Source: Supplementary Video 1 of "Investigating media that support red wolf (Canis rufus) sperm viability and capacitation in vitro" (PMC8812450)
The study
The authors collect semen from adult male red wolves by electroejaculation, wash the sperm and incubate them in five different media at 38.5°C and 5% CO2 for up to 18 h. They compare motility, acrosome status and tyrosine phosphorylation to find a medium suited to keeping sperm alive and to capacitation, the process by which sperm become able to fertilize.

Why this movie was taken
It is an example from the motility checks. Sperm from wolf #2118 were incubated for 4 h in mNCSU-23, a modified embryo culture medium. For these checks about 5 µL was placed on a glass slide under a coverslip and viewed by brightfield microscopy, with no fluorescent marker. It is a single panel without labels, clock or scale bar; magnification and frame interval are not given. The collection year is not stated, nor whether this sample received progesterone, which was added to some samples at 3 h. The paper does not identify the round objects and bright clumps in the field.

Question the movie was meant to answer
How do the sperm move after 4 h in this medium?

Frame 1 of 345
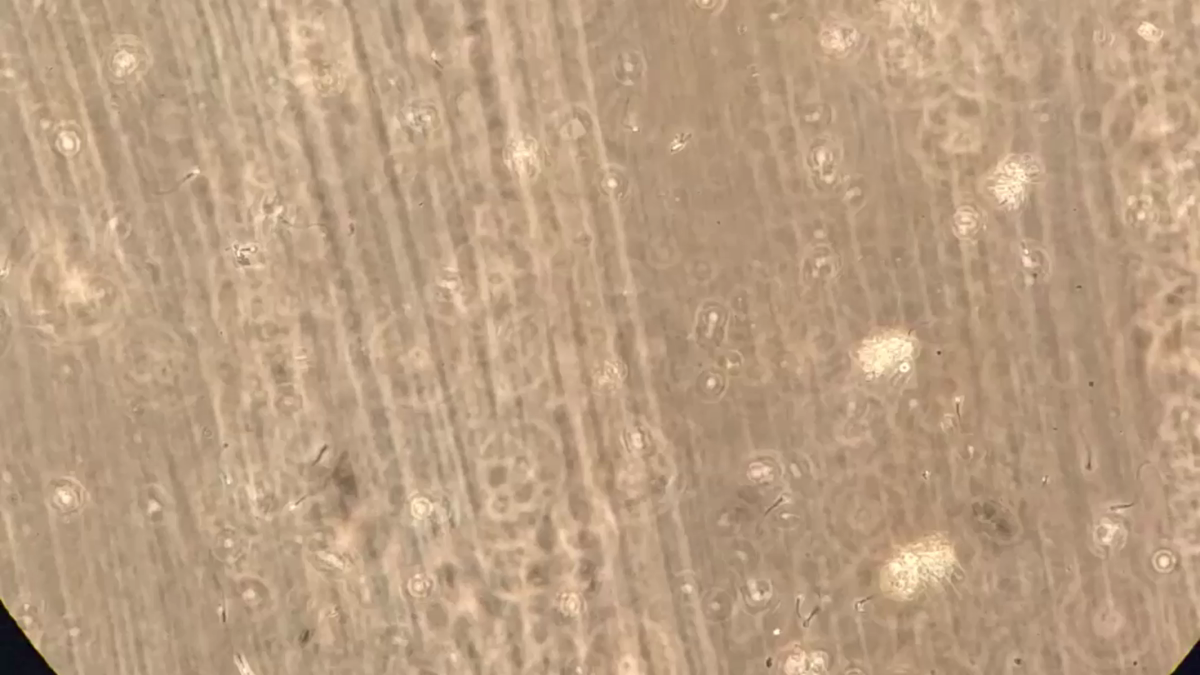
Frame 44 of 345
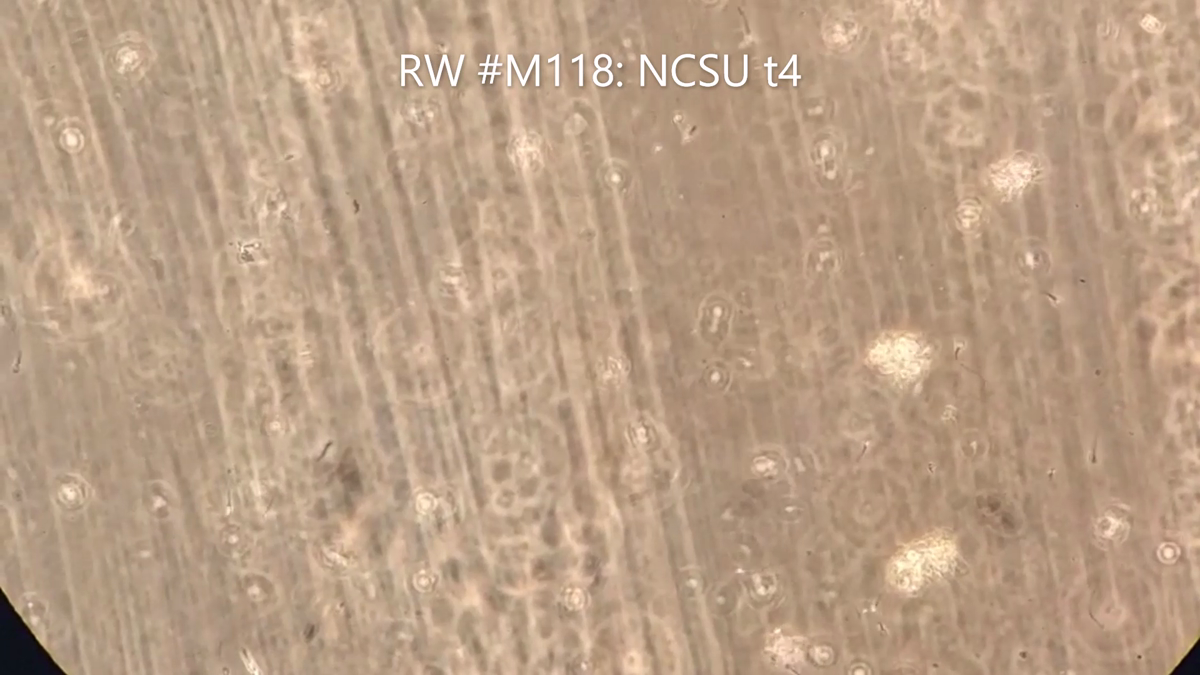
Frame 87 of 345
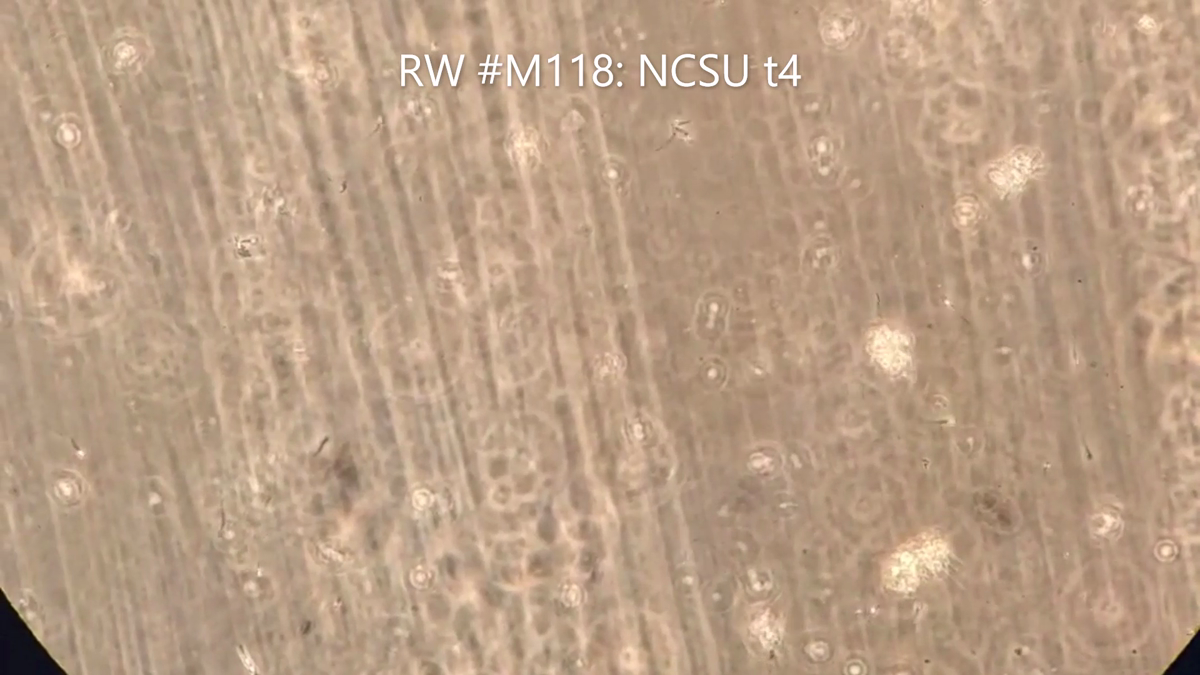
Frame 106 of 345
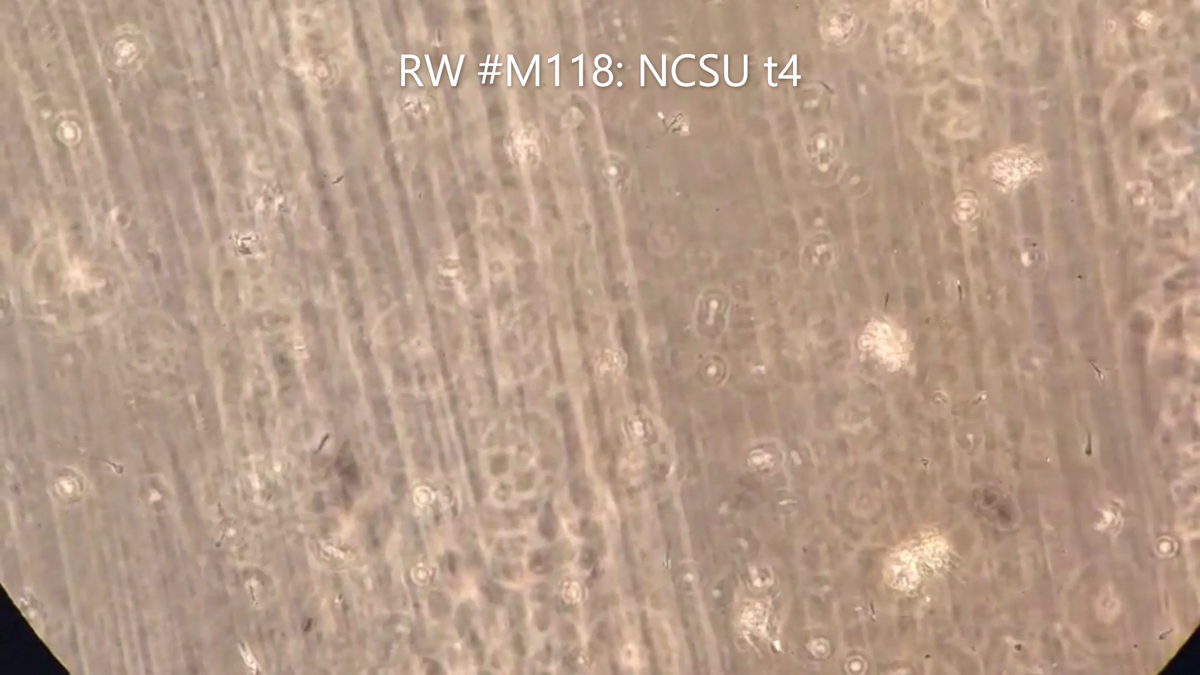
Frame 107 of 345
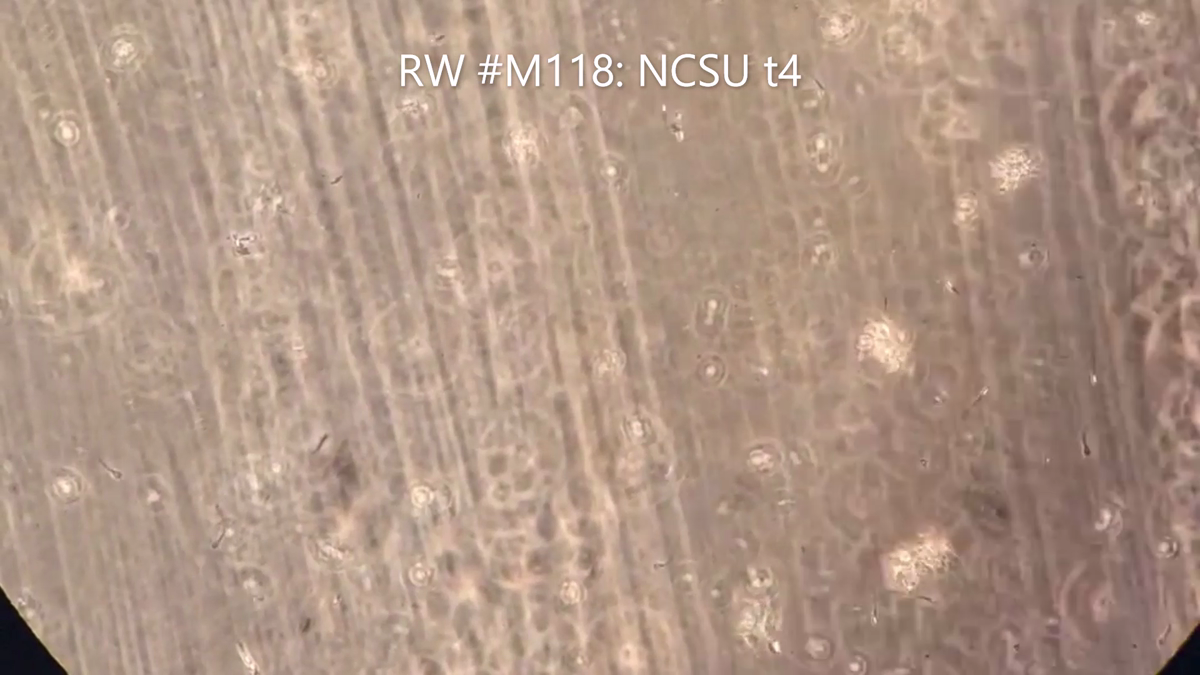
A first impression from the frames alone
A tethered sperm appears to pump fluid: a nearby speck is drawn in from the side, then swept along the tail and past its tip. Seen: at frame 1 the speck lies more than one visible sperm length to the side of the tethered head and slightly beyond it, on the side away from the tail. Relative to that head it hardly moves for about 150 frames. It then slides level with the head (around 204-234), closes in on the tail (265-321) and runs toward and beyond the tail tip (331-341). It gains about as much ground in the last 40 frames as in the preceding 300. Another small ring-like speck farther to the left keeps nearly the same offset from the tethered cell throughout, so field drift does not explain the motion. Established: a flagellum whose head is held still pushes fluid toward its tip and draws in replacement fluid from the sides. Inference: the speck is a passive tracer of this flow, which would show that the stalled cell still generates thrust for the whole record. The notes treat this cell only as rocking in place and miss the speck. Alternatives are a weakly motile body, a floating particle in a slow local current, or a particle touched by the tail. Displacements were judged by eye from sampled frames.

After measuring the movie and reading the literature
Stuck sperm appears to pump fluid past specks
Beside one red wolf sperm stuck to the slide by its head, three of six nearby small objects moved in toward or out beyond its beating tail, as they would if the cell were pumping the surrounding fluid.

What could not be tested comes first. There is no second movie, no comparison with an immotile stuck sperm, and no scale, clock or depth. The claim concerns one cell and six small objects near it.

A sperm whose head has stuck to glass can still beat, and should then push fluid tailward while replacement fluid comes in from the sides (established physics). The first reader proposed that one bright speck shows this. The motion is real. Relative to the head the speck starts 43 px to the side, creeps 12 px by frame 150, draws level near frame 200, then accelerates: 38 px in the first 300 frames, 42 px in the last 40. Four other objects move 2 px or less during that run, so drift fails.

The stronger evidence is a speck the first reader missed. A small dark body left of the tail drifts in 290 frames earlier, crosses the tail axis at about 3.5 px per frame, and slows to about 0.25 px per frame on the far side. Two particles speed up at the same place at different times. A third moves outward ahead of the tail. So three of six nearby objects clearly follow the expected flow; one on the right moves headward, as return flow would; one is ambiguous; one out-of-focus ring stays still, against expectation unless it lies at another depth.

A confined dipole flow explains about half the velocity variance, against at most 18% after shuffling. Left-one-out tests are mixed: directions of near-axis specks are predicted, but the first speck's error is no better than uniform flow, and the ring, the right-hand speck and one distant speck are predicted worse than by no motion. No jitter at the beat period was found, and measured tail swing falls after frame 60, so steady thrust is not shown.

Two details need correcting. The speck is not quite still at first. The straight dark 'tail' is only its proximal part; fainter distal tail reaches 40 px or more and often curves up and right. Passage beyond the true tip is not shown.

Tail contact may add to motion at closest approach, and passivity of the specks is inferred. The source paper reports heads adhering and cites this video for beating patterns; specks or flow were not found in its searched passages or Figures 1-3. Currents of attached flagellates are well described by a point force above a wall, and sperm flow has been simulated and, by citation, measured. This is an unremarked instance of expected physics, with modest novelty.

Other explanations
1. Field drift or stage motion: four other objects move 2 px or less while A runs. Below 1%.
2. Broad slow current: would carry neighbours together and would not speed up A and B at one place about 290 frames apart, nor move F the other way. About 3%.
3. Self-propelled specks: B is small and elongated and could be a bacterium (the medium contains penicillin/streptomycin); its crossing of the tail axis alone would fit swimming. Self-propulsion does not predict matching routes or slowing with distance. Absence of beat jitter in A does not separate the two. About 6% as main cause.
4. Direct contact or dragging by the tail: possible for A in its last 10-20 frames and B around 46-56, but not for A's slow approach from 40 px or D's outward motion. Main cause about 4%; contributor at closest approach about 25%.
5. Flow from passing sperm: swimmers crossing above the tail at frames 84-150 displaced C and D, but B's crossing precedes them and none is seen beside the cell in A's final run. About 1%.

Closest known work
Nearest opened: PMC12423646 (passages): flow fields of attached flagellates and other suspension feeders are well described by a point force above a no-slip surface. Same physics; differs in being feeding protists.
PMC6613345 (passages): computes velocity fields around tracked human sperm and says such fields were earlier visualised by micro-PIV (Hamad 2017, not opened). Differs in being simulated swimming cells.
PMC8329702 (passages): review of sperm flow models; its references include Curtis et al. 2012 on a tethered hyperactivated mammalian sperm (not opened).
PMC5680276 (passages): head-tethered human sperm beating at about 20 Hz; the passages returned report no tracer flow.
PMC8159377 (keyword hits): tethered mouse sperm energetics; only a cited flow-field reference turned up.
PMC3581566 (search abstract only): dog sperm attached to uterine epithelium keep beating.
What is left as new: only the instance, stray specks beside one adhered red wolf sperm in a routine motility slide. Searches covered titles and abstracts of open papers only, and the micro-PIV work was not read.

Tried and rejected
Stabilised-stack tracking with updating templates locked onto fixed stripes after the illumination disturbance; replaced by tracking in raw frames with the head track subtracted. Tracker for A slipped at frames 330-341 and was redone; C after about frame 80 is not used. Whole-field tracking kept 53 features: A had the largest displacement; other large ones lie on or beside the moving lower clump. Time-coloured field map showed swimmers and, near this cell, the paths of A and B. Wall-stokeslet line rejected as poorer than the dipole. Beat-period jitter of A was sought and not found; with residuals of 0.3-0.4 px and probable aliasing this is inconclusive. An immotile-cell control was not obtained.

